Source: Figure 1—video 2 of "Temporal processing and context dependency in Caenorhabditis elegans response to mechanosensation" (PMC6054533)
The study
The authors film many young adult worms crawling on unseeded agar plates, stimulate their six soft-touch neurons with light or tap the plate, and classify each worm's behaviour automatically from its posture dynamics.

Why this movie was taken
It gives examples for the behaviour classification. The worms come from the random-noise light series: strain AML67 (light-gated channel Chrimson and mCherry in the touch neurons), grown with the cofactor retinal or without it (control). Filming was under infrared light at 14 frames per second, so the bright worms on black are not a fluorescence signal. Nine panels (3 × 3), one per class, each show 16 randomly selected cropped worms (4 × 4). The coloured class names were given by the experimenters; the colours only identify the class. Examples last 3 s. The red clock starts at -1.500 s; what zero marks is not stated, and the file probably repeats the clip. No scale bar and no stimulus indicator.

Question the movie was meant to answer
What do posture and movement look like in worms assigned to each class, and how alike are worms within a panel?

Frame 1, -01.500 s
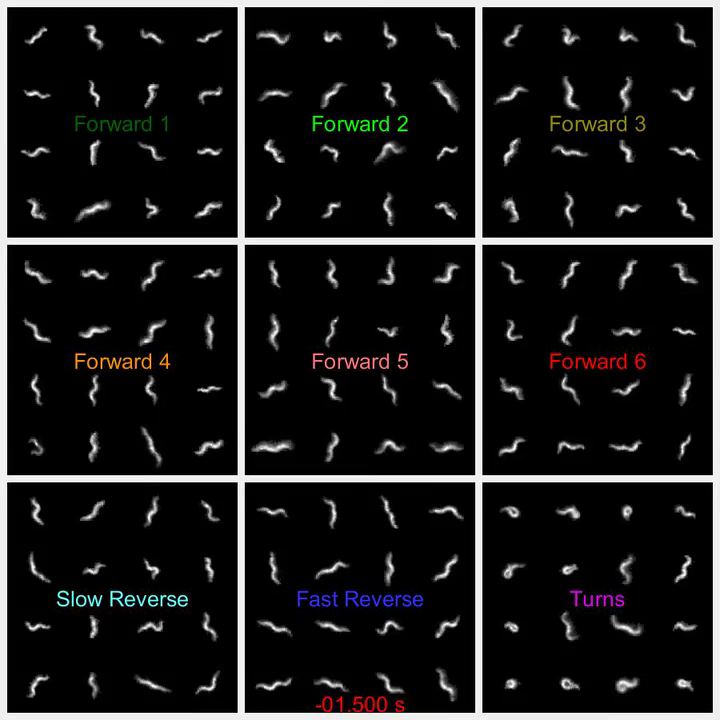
Crawling young adult *C. elegans* hold dorsoventral body waves in eight of the nine classes, while many worms in Turns are already coiled. In this nematode, body-wall muscle contracts on one side as the opposite side relaxes. B-type motor neurons drive the wave from head to tail for forward crawling, and A-type neurons drive it from tail to head for reversal. Interneurons bias the choice, AVB and PVC toward forward, AVA, AVD and AVE toward reverse. The six soft-touch neurons feed this circuit: anterior touch (ALM, AVM) normally provokes reversal, and posterior touch (mainly PLM) forward acceleration. Chrimson lets light excite these neurons if retinal is present; without a stimulus or retinal label here, no individual posture can be attributed to them.

The clip asks whether each class is a distinct motor pattern. Forward and reverse worms show similar shallow S- and C-shaped bends, since the two gaits share a waveform and differ in the wave's direction, which one frame cannot reveal. About half of the worms in Turns have closed into loops, consistent with the deep bends of omega turns; others remain open, so they are probably at another phase of the manoeuvre.

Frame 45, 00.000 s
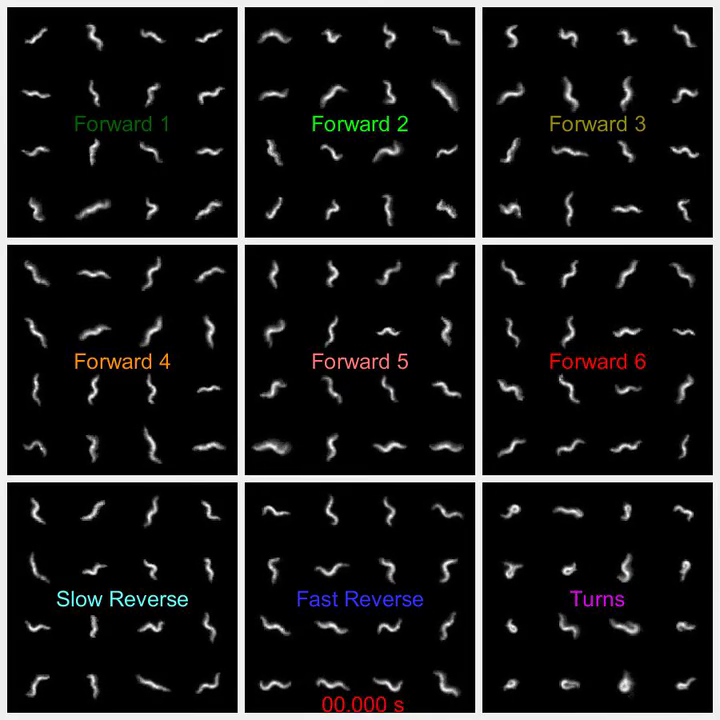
The classes now separate by how fast bends travel along the body, more than by posture. Forward 1 and Slow Reverse worms nearly hold their bends for 1.5 s, Forward 3 worms shift theirs at about 0.3 Hz, and Forward 5 and Forward 6 worms run at about 0.5 and 0.6 Hz, each worm by its own phase. In other work wild-type crawling centres near 0.47 Hz, with a slower group near 0.17 Hz (PMC7986531). Motor neurons are probably alternating dorsal and ventral contraction faster in the quick worms, under stronger premotor drive. Matching endpoints can mislead: at least one Forward 6 worm passes through other shapes before returning near its start.

Turns worms are at different phases of deep bending: one previously open worm curls into a loop while a few others uncoil, supporting the earlier phase explanation. Head and tail are not distinguishable and cropping removes displacement, so headward and tailward waves cannot be told apart. No change common to all panels suggests a shared stimulus response.

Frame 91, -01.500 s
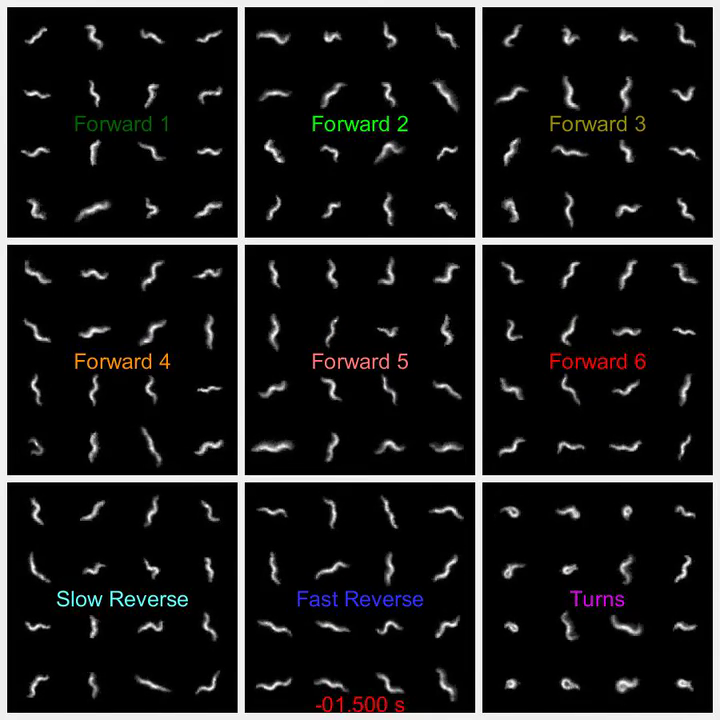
The Fast Reverse worms bend progressively more deeply as the example runs on. Several that start shallow or nearly straight become S-shaped by zero, and by about 1.2 s two neighbours are tight hooks. Body-wall muscle is therefore probably contracting more strongly on alternating sides under sustained AVA drive to A-type motor neurons. In other work, reversals of four or more body bends usually end in an omega turn, whose opening head bend has been attributed to RIV and SMD motor neurons (PMC3614513), but no clear closed loop appears in this panel.

At least three coiled Turns worms open into S shapes or extended waves by about 1 s, consistent with leaving a turn, while others stay looped. Nearly all Forward 5 worms invert their mid-body bend at least once between zero and 1.4 s, half a cycle in about a second, so they crawl near 0.5 Hz. Forward 1 and Slow Reverse worms still barely reshape, supporting their slow wave.

The clock then resets, so the abrupt recoiling and straightening are replay, not behaviour.

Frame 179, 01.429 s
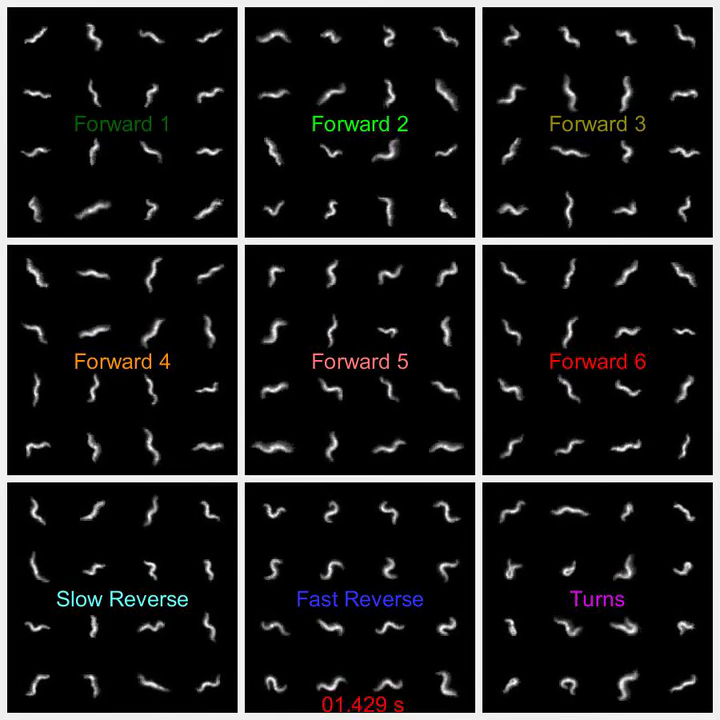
In Fast Reverse, most worms shift from shallow to deep bending over a similar part of the clip. About two thirds start with almost stationary bends, which are travelling by about -0.9 s while still shallow; S shapes are clear around zero, and roughly two thirds of the panel is in compact S shapes or hooks by 1.4 s. Such alignment suggests that examples are centred on a shared behavioural sequence, with reversal probably starting a little after the clip begins rather than at zero. A-type motor neurons would supply the travelling wave, and stronger drive to them could deepen it. Classification by posture dynamics may itself select this pattern, so it need not follow a stimulus. Slow Reverse worms mostly keep their shallow bends.

Turns worms largely do the opposite: of about nine initially closed bodies, several open into hooks, S shapes or extended waves, leaving only a few looped, as muscle probably relaxes on the overcontracted side. These are the same worms replayed, so they refine the timing without adding independent evidence.

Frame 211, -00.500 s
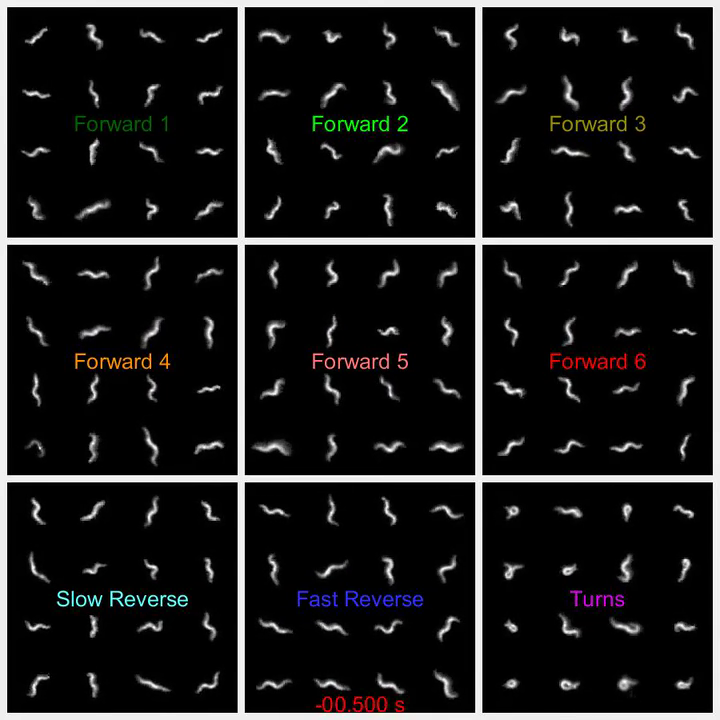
The Fast Reverse worms start their waves within this second. In about two thirds of the panel bends hardly move along the body just after replay begins, yet by about -0.9 s most travel at 0.6 to 0.7 Hz, faster than in any forward panel. The body is still shallow then, and at least two worms that begin nearly straight have gained clear bends by -0.5 s, so wave travel starts before the deep bends and hooks appear. AVA drive to A-type motor neurons is probably switching on, with the exact moment differing between animals.

The Turns worms mostly hold their coils meanwhile: eight or so are still looped at -0.5 s, so most of the uncoiling comes later. A held coil suggests sustained one-sided muscle contraction. In other work touch-evoked omega turns are ventral (PMC3614513), but ventral and dorsal sides cannot be told apart here.

One Forward 5 worm replaces a central bend with the opposite one as its crest moves toward one end, evidence of a travelling wave at roughly half a cycle per second. Forward 1 and Slow Reverse worms still nearly match their late postures, consistent with slow propagation or near-pausing. These remain replayed examples.

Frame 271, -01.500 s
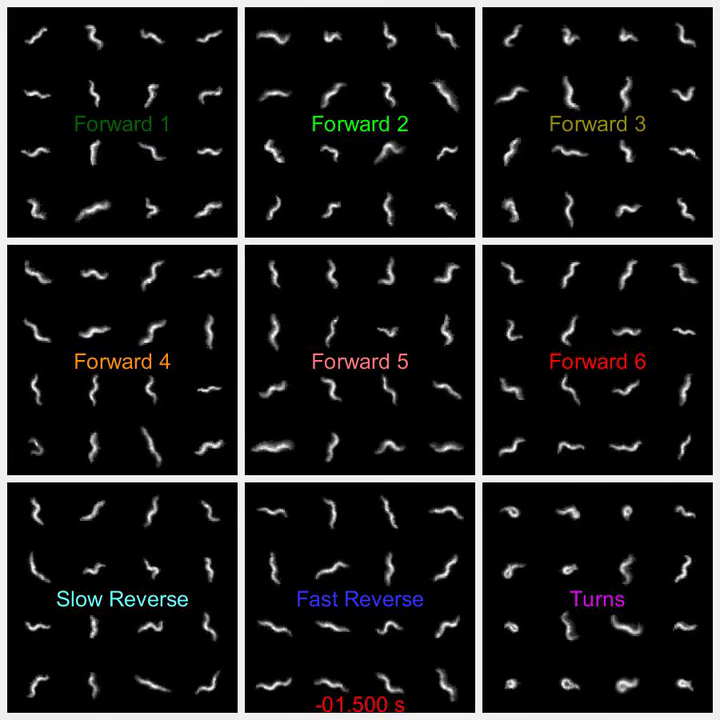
The Fast Reverse worms propagate bends as well as deepen them. One worm's central bend is on one side near 0.2 s and on the other by about 0.8 s, and a neighbour inverts between roughly 0.8 and 1.2 s. Body-wall muscle is therefore alternating sides within a second while bend amplitude grows, so the late hooks are better read as phases of a deep travelling wave than as a held contraction. The deeper bends appear first at the end where the waves arise, which is the tail if the class label is right. A-type motor neurons probably set both rhythm and depth, without needing extra drive from the head and neck.

In Turns, one coiled worm frees a lengthening stretch of body while its loop ends up near one extremity, then opens into an S by 1.2 s. The deep bend probably travels along the body, which refines my earlier picture of simple relaxation. A nearby worm stays compactly looped, so exits are not synchronous.

Forward 1 and Slow Reverse worms barely reshape. The final jump in posture is replay.

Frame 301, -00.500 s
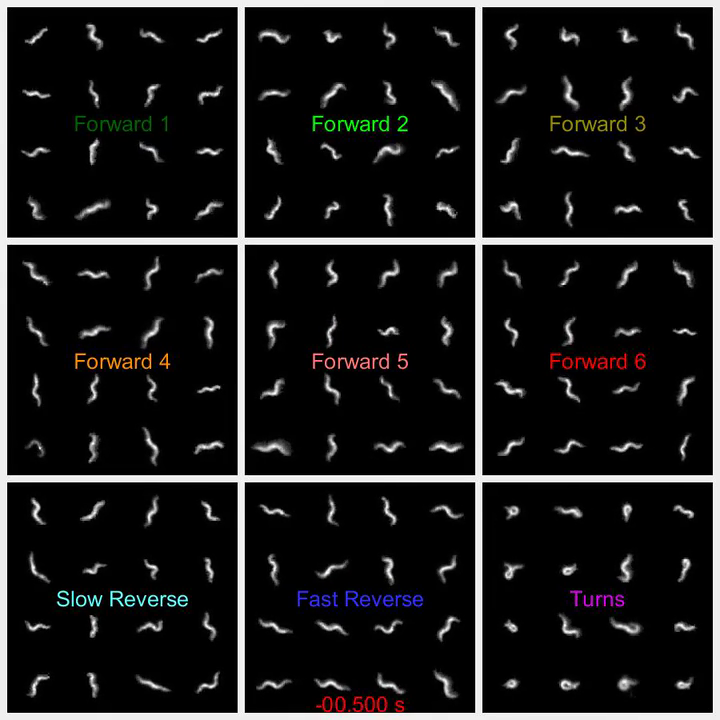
A Turns worm enters a deep bend here, the counterpart of the exits described before. It begins as an open S, hooks at one extremity by about -1.0 s and curls that end into a near-closed loop by -0.5 s, with the rest of the body trailing. Omega turns are known to start with a strong head bend, so the curling end is probably the head, with neck muscle overcontracting on one side (SMD and RIV are candidate drivers). Most initially coiled neighbours stay looped, so entry and exit overlap within this class.

In Fast Reverse, one worm already inverts its central bend, and another goes from nearly straight to an S. Wave propagation is therefore under way before the late deepening, which argues against reversal starting at zero.

Several Forward 5 worms invert bends within this second, and another deepens a hook at one end, consistent with alternating muscle drive. Forward 1 and Slow Reverse barely change. This is replay, so it adds no new animals.

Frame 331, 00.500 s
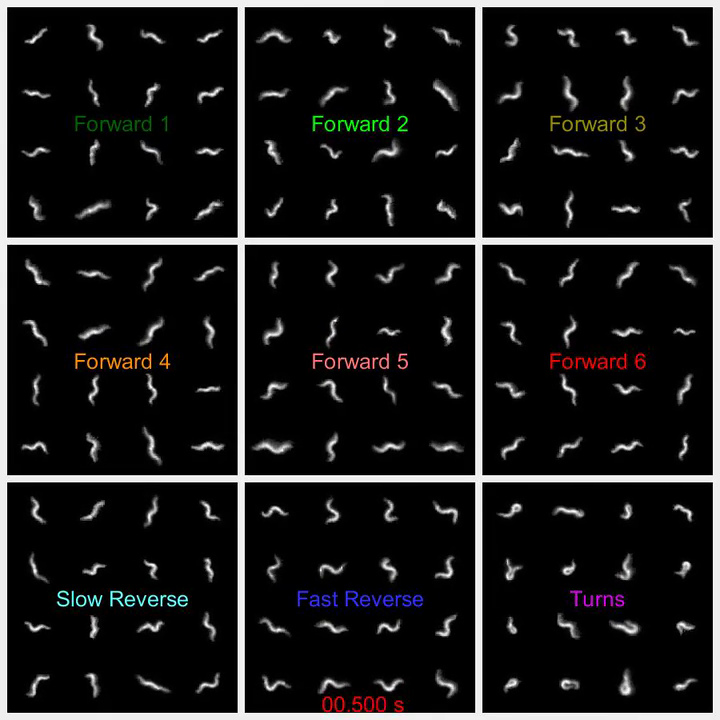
Turns worms are now leaving their coils, confirming that most uncoiling follows the early hold. One coil has opened into a shallow wave by 0.5 s, another into a C and a third into a hook. The worm whose loop moves to one extremity already has a longer free body by about zero. In other work, the deep omega bend travels tailward as the worm exits, so the looped end is probably the tail here, though this is unconfirmed.

In Fast Reverse, one worm's central bend shifts toward one end while an opposite bend forms behind it. If the class label is right, waves run tail to head and the new bend arises at the tail end, as expected from A-type motor neurons. Several neighbours deepen into S shapes across this second, with no jump at zero.

Some Forward 2 and Forward 3 worms also reshape or invert bends, so forward wave activity is not confined to the higher-numbered classes. Forward 1 and Slow Reverse barely change.

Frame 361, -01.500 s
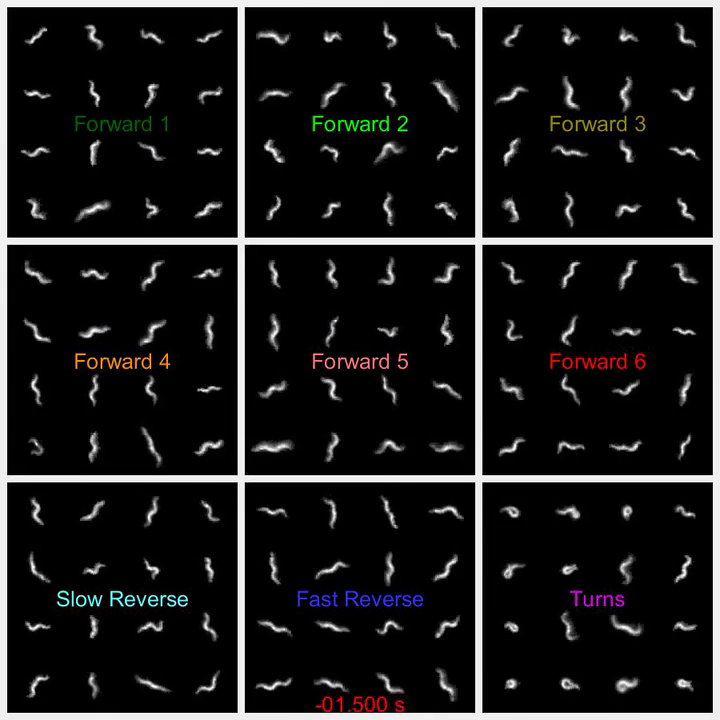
The Fast Reverse worms keep their body wave running while bends are deep. One exchanges its central crest for an opposite trough between 0.5 and 1.0 s, and at least two neighbours invert over about the same interval. Successive mid-body inversions lie about 0.7 to 0.8 s apart, so the rhythm here is about 0.6 Hz, only modestly faster than the 0.5 Hz of the Forward 5 worms. A-type motor neurons under AVA drive probably alternate the two muscle sides. The bends stay deep as they invert, supporting the travelling wave over a held hook.

In Turns, the worm whose loop sat at one extremity keeps it until about 0.8 s and is an open S by 1.0 to 1.1 s. A second coil opens by then too. The final release is thus quick once the bend reaches the body's end. Another worm stays closed to about 1.3 s, so exits remain staggered.

Forward 1 and Slow Reverse worms hardly change. The recoiling and straightening at the end are replay.

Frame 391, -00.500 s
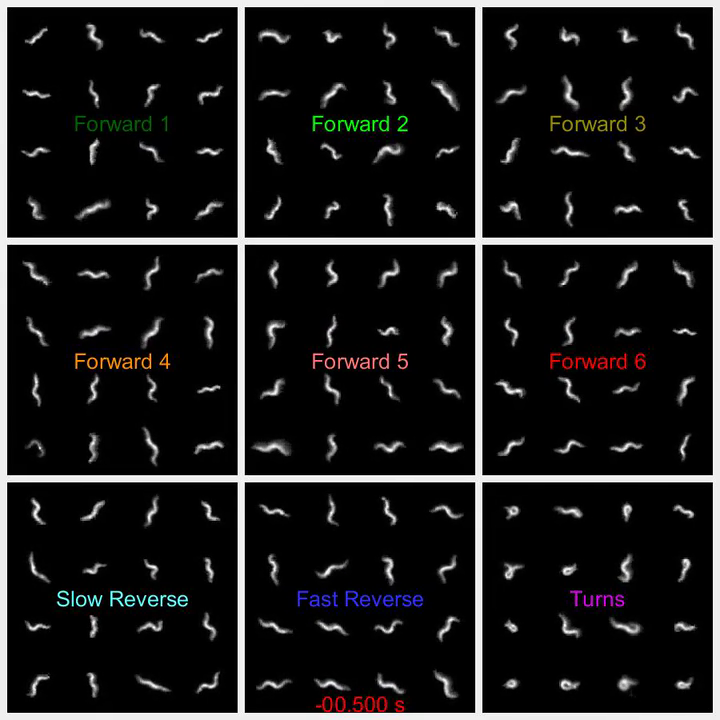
The Forward 5 and Forward 6 worms pass their bends along the body in a continuous sequence, at about 0.5 and 0.6 Hz. In one Forward 5 worm the central crest moves toward one end as a trough forms behind it, giving a two-bend wave by about -1.0 s. A Forward 6 worm unfolds a terminal hook into an S over the same second. Another Forward 5 worm hooks one end progressively. If that end is the head, neck muscle is starting the next bend, which B-type motor neurons, probably aided by stretch feedback, would carry tailward. Forward 2 and 3 worms reshape too, but at about 0.2 and 0.3 Hz, so the higher-numbered classes look like the same gait run faster. Forward 1 and Slow Reverse stay almost fixed.

In Turns, one coil with a single obvious free arm seems to gain a second short free end by -0.5 s, as though the loop were shifting inward along the body. That suggests a held coil can still carry a moving bend, refining my idea of sustained contraction in one place. This is replay, so it adds no new animals.

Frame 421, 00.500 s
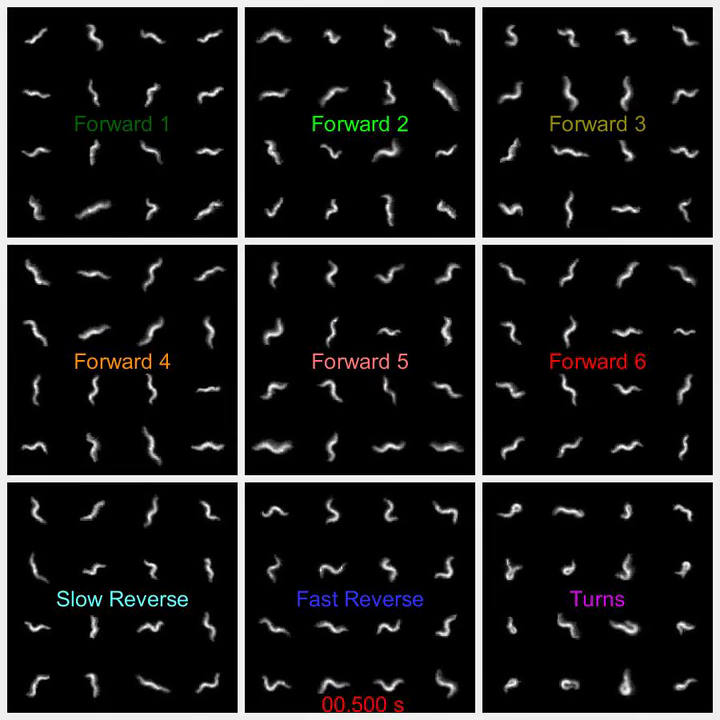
The Turns worms move their deep bends along the body during this second, so a coil can persist while the muscle holding it changes. In one, a free arm lengthens by zero and the loop is left at one extremity through 0.5 s, so the loop migrates gradually before it opens. A neighbour keeps a mid-body loop with two free arms, which supports an inward-travelling bend; other work describes turns deeper than omega turns, the delta turns (PMC5030097). Other coils open into a C, a hook and a shallow wave.

In Fast Reverse, one worm forms a central trough by zero, then shifts it toward one end as a crest forms behind. In another, bends move away from an end that hooks sharply between about 0.2 and 0.5 s, so the hook is the newest bend, entering where the waves arise. If the class label is right, that end is the tail, and A-type motor neurons there are probably starting each wave deeper than the one before. Forward 1 and Slow Reverse barely change. These are replayed examples.

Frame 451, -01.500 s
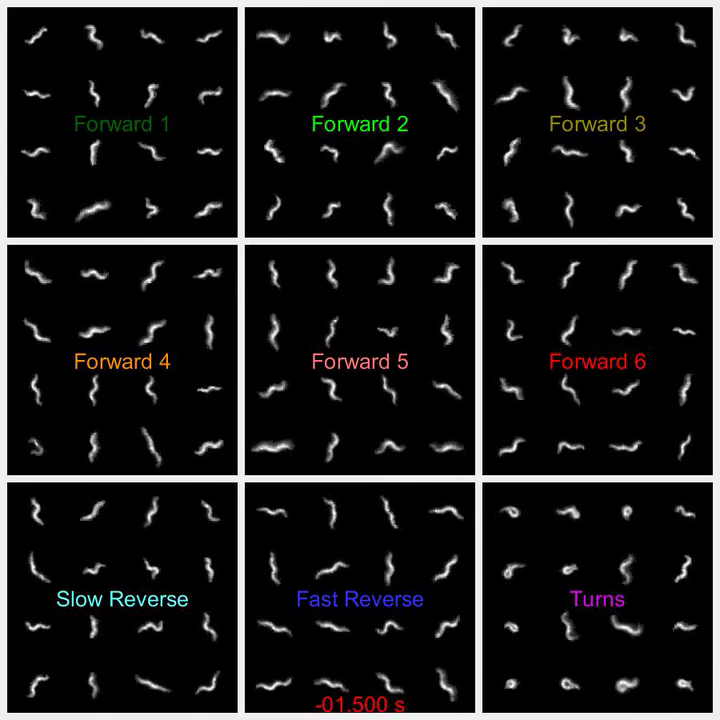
The Fast Reverse worms keep their bends moving while amplitude is high. In one, the central crest moves toward one end by about 0.7 s and a trough has taken the middle by 1.0 s. A neighbour inverts in the opposite sense over much the same half-second. A-type motor neurons are therefore probably still alternating the muscle sides, rather than locking one side contracted before a turn. Over the same interval, a Forward 5 worm only shifts its central trough toward one end to form an S, nearer a quarter cycle, as expected of its 0.5 Hz rhythm against about 0.6 Hz in reverse.

In Turns, the loop at one extremity opens into an S by 1.0 s, but the self-crossed neighbour keeps its mid-body loop and both free arms to about 1.3 s. Its bend therefore does not progress steadily as I implied; drive may be sustained, or body contact may slow propagation.

Forward 1 and Slow Reverse barely reshape. The last postures are replay.

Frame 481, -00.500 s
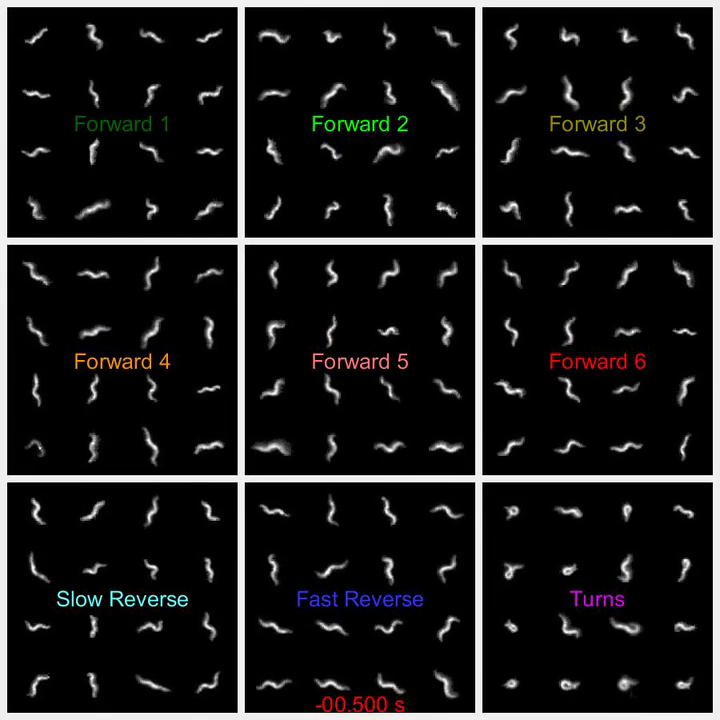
The Fast Reverse worms bring their waves from near standstill to full tempo within this second. Few bends move much before about -1.2 s, but by -0.9 to -0.5 s the typical worm runs near 0.7 Hz, and the quickest reach about 1 Hz while still shallow. One passes its central crest toward one end and gains a trough in its place by -0.5 s, while others deepen from nearly straight to S-shaped. AVA drive to A-type motor neurons probably rises over a few tenths of a second, in keeping with a reversal that begins after the clip does. A Forward 5 worm also inverts its central bend here, but Forward 5 keeps one tempo throughout and shows no such start.

In Turns, one hooked worm draws its long free arm in and closes to a near-ring by -0.5 s, so not all the early coils are simply held; muscle on the inner side is probably still shortening.

Forward 1 and Slow Reverse stay almost fixed. This remains replay.

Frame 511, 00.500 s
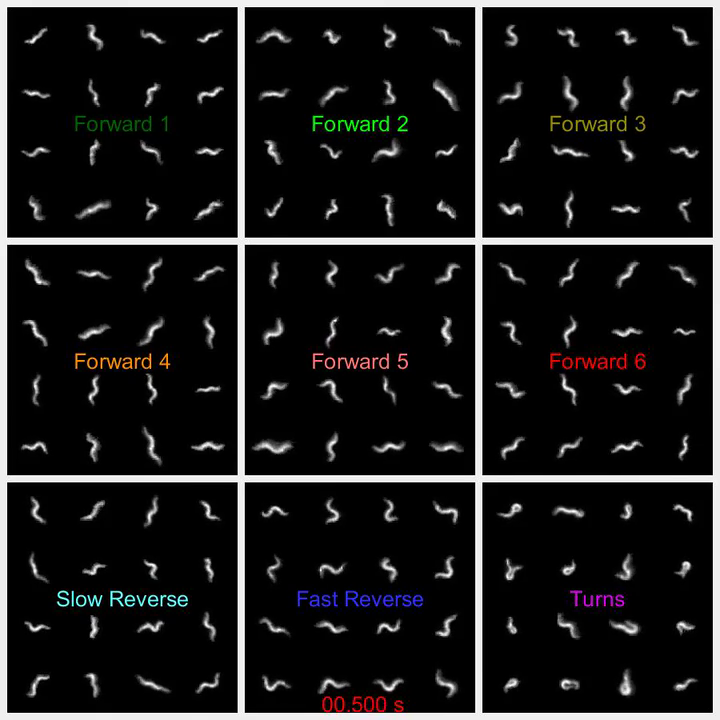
The Fast Reverse worms deepen their bends at a nearly steady wave rate of about 0.7 Hz, whereas the Forward 5 worms pass bends along at a more constant depth. One reverse worm forms a central trough by zero, holds it near mid-body to about 0.3 s, then shifts it toward one end by 0.5 s as a crest forms behind. Another folds one end into a hook only after about 0.3 s, at the end where its waves arise. The deepening spreads from that end, so A-type motor neurons are probably recruiting more muscle force per wave rather than cycling faster, again without a sharp onset at zero.

In Turns, one worm goes against the general uncoiling, curling from a hook with a long arm into a loop with a short arm by 0.5 s, while others open to a C, a hook and a shallow wave. Individuals are thus not phase-aligned.

Forward 1 and Slow Reverse barely change. This is replay.

